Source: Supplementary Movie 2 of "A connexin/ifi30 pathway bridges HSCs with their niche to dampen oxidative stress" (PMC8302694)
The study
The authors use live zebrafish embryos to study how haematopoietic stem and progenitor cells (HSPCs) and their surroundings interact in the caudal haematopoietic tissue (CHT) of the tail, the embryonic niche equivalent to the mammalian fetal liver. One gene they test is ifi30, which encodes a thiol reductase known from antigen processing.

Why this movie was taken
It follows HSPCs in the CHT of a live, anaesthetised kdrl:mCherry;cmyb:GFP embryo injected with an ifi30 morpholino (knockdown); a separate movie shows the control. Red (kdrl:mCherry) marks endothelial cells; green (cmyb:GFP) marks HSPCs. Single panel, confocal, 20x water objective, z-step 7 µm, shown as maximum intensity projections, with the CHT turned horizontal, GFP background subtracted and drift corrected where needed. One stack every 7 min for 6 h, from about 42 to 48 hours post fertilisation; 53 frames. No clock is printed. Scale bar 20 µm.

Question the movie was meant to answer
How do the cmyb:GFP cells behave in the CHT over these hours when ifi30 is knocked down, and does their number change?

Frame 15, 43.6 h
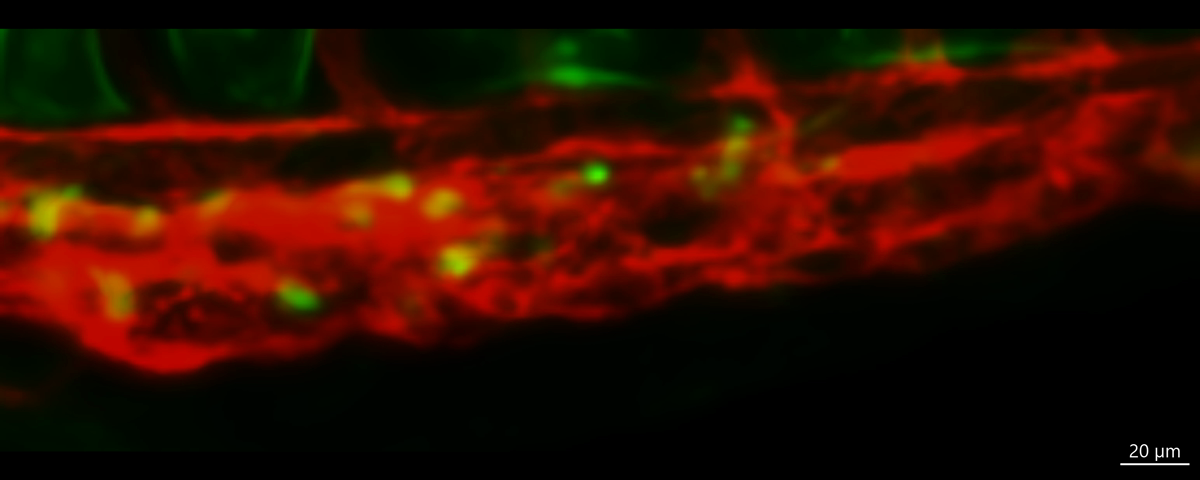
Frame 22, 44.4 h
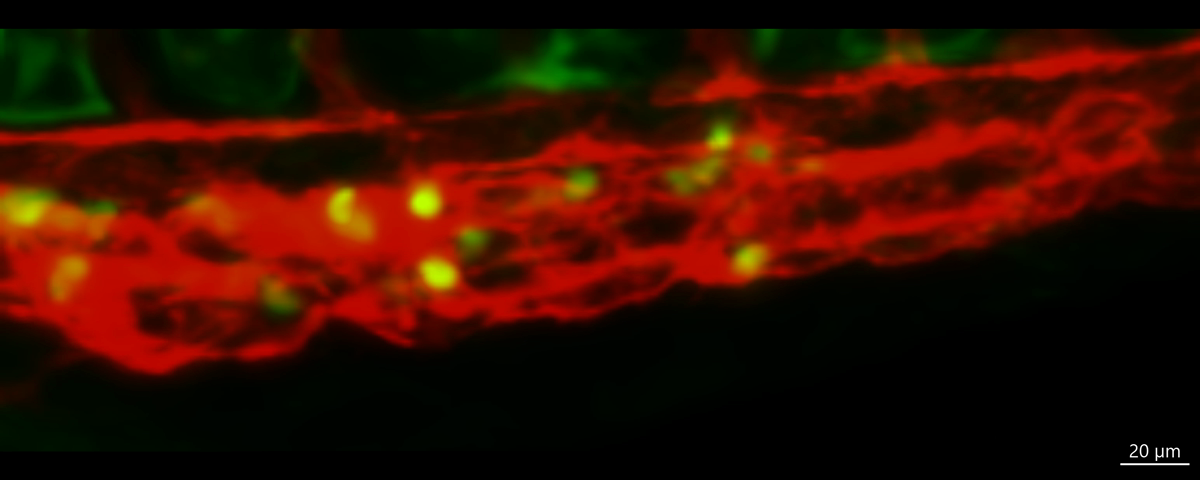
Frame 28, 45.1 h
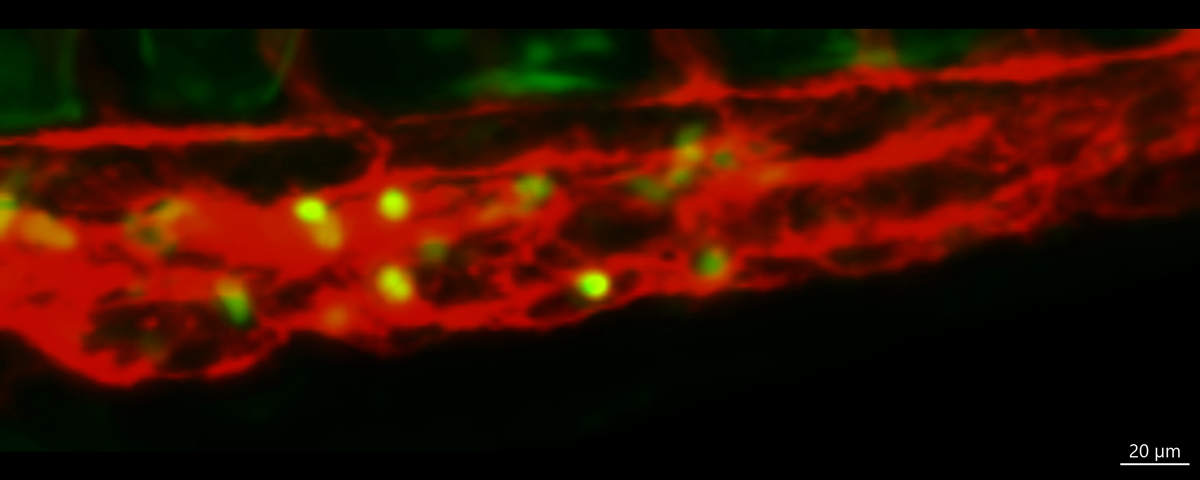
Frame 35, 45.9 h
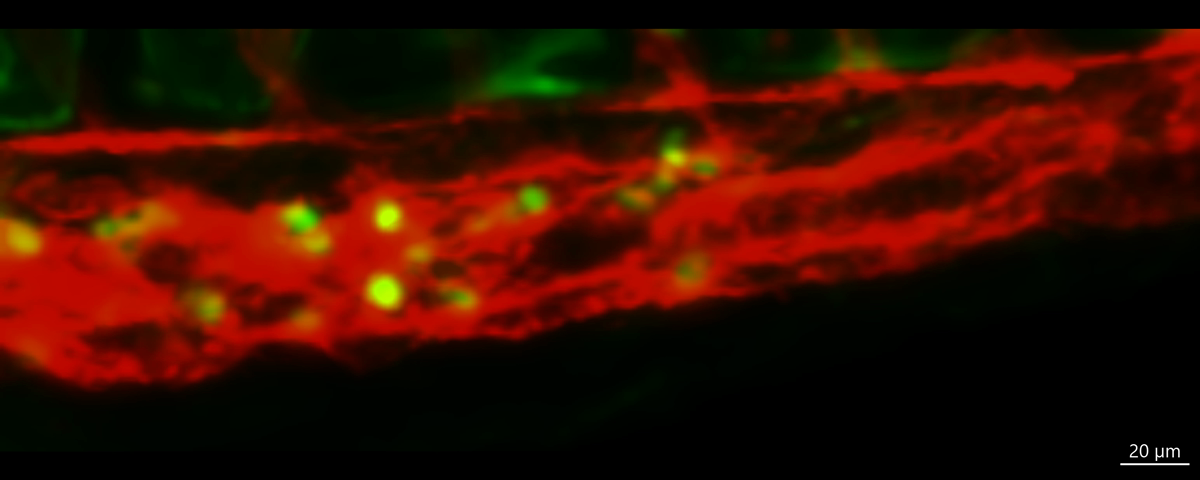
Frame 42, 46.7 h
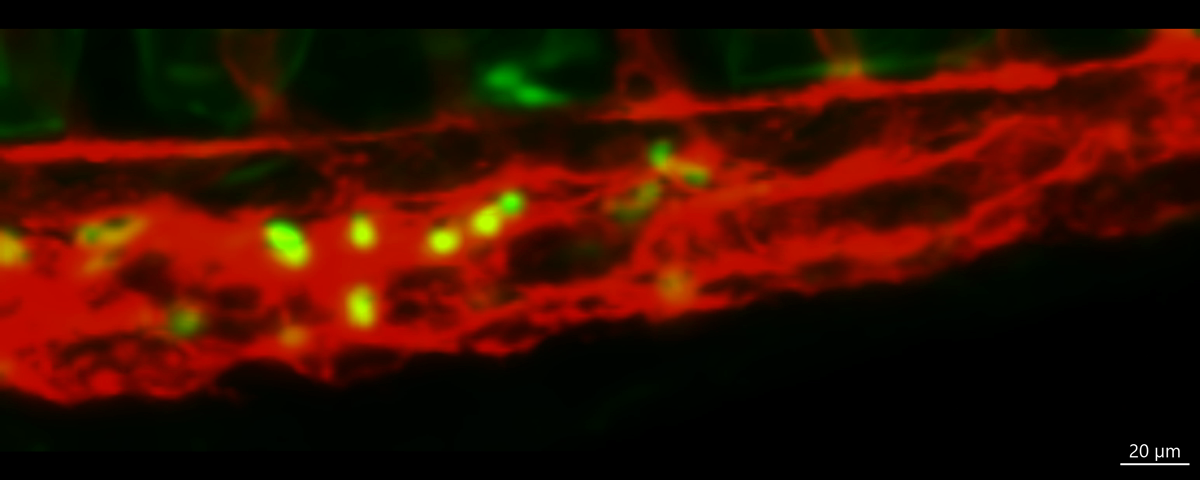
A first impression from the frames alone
Roof HSPCs send thin GFP bridges to neighbours, sometimes just before they meet. Seen: a thin GFP strand links a dim roof cell to its bright neighbour at 43.5-43.6 h, and the two are in contact by 44.2 h. At 45.6 h one member of that pair stretches a long arm toward the next roof cell and then withdraws. At 47.5 h the front cell of the row bridges to the next roof cell, and by 47.7 h only one body is left there. Inference: HSPCs may probe for neighbours with protrusions, so pairing would be contact-guided rather than chance. Both could instead be crawling along the same endothelial track, or the strand could be a retracting tail or a third, flattened cell.

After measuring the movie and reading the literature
Blood stem cells' strands come and go
In a zebrafish embryo's tail, green blood stem cells briefly stretch strands that reach or overlap neighbouring cells, and the same happens in a control embryo, but one strand-linked pair kept its distance for over an hour and in neither embryo was a strand shown to make a meeting more likely.

Blood stem and progenitor cells gather along the roof of a vein plexus in the zebrafish tail. The first reader saw green strands linking neighbours, sometimes before they met, and suggested that cells probe for partners. The deciding tests, whether membranes touch and in what depth, cannot be run on projections of 7 µm planes taken every 7 min.

Linking signal is present in all three cited events, as thin strands in two. At 43.5 h the path between a dim and a bright cell carries 56% of the dimmer cell's brightness, against 20% a frame earlier at similar spacing, so blur is not the cause. At 45.6 h an arm nearly reaches the next cell and is withdrawn. At 47.5 h a whole cell closes in through a thick neck; the single body that follows holds about the area and signal of both.

The first pair had been linked or touching in four earlier sampled frames from 42.2 h, and kept 12-17 µm apart until closing at 44.1 h. At 43.6 h, in a soft frame, the strand comes from the bright cell and passes the dim one.

Does a bridge raise the chance of meeting? In this embryo the answer is open. Under two loose criteria 6 of 24 and 6 of 22 bridged pairs met, an excess of 0.15 over spacing alone, but the pair-level intervals just include zero; a third loose setting gives 4 of 18 and a strict one 1 of 11, with no clear excess. The control embryo, with 40-72 bridged pairs, shows +0.02 to +0.06, all including zero. Spacing itself predicts meeting. Beyond 16 µm arms point toward the nearest neighbour 33 times and away 24; control 17 and 26. Closer in, they favour the neighbour, where blur may contribute. Arms precede the owner's own step here but not clearly in the control.

The best reading, inferred, is reversible protrusion by crawling cells sharing a track. Strands also occur in the control, so they do not require the knockdown. Two further movies could not be scored. Repeated linking was seen in 3 of 7 long-lived pairs here and 10 of 19 in the control, but threshold flicker could produce part of this.

The paper's text, Figs 1 and 4 and Supplementary Figs 9 and 15 report counts, not strands. Attached putative HSPCs are known from kidney marrow; live, reversible strands in the early tail are what is left as new, in two embryos.

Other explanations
(a) Contact-guided pairing by probing arms: about 15%. For: events ending in contact (frames 14-19 and 47-50; control 18-21) and the loose-criterion excess here. Against: pair-clustered intervals include zero in both embryos, no clear direction bias beyond 16 µm, earlier links in the same pair. Needed test, not possible here: fast, fine stacks with membrane labels, in several embryos.
(b) Overlap at different depths, or a third thin cell: about 10% as main cause, likely in part. For: 7 µm planes; the frame 15 strand runs past the dim cell. Against: frames 14, 32 and 49 join a cell body smoothly. Depth cannot be tested in projections.
(c) Blur between bright clipped cells: about 2%. Against: same pair, similar spacing, ratios 0.20-0.31 in frames 13 and 16.
(d) Bridges left by division: about 3%. Against: the cells of the named pairs begin separate; lineage before 42 h unknown.

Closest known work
PMC9391045 (opened, passages) is nearest: electron microscopy of 5 dpf kidney marrow shows a putative HSPC attached to two others. Same: direct HSPC-HSPC contact in zebrafish. Left as new: live, reversible strands between cmyb:GFP cells in the 42-48 h tail, in two embryos.
PMC9524573 (opened, passages): live tail imaging of macrophages contacting HSPCs; the partner differs.
PMC8302694 (source, opened): counts only.
PMC13237313 (abstract opening only): review of tunnelling nanotubes; the strands here are not resolved well enough to compare.
PMC4346256 (Tamplin 2015): tried, not in the open collection. Searches were limited; none returned a paper scoring strands before HSPC pairing.

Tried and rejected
Blur as whole cause: rejected. First arm-direction count (116 toward, 55 away; control 239, 75) favoured probing but admitted close neighbours whose blur merges and non-HSPC edge signal; the tightened count is in a check. Frame-level permutation treats repeated frames of a pair as independent; replaced by a pair bootstrap. The strict criterion misses frames 14 and 15, so its null is weak evidence alone. Frame 49 lies outside the four-frame outcome window. Knockdown-specific effect: the strands also occur in the control; rates were not compared. Departure of the front cell at 47.7 h: disfavoured.

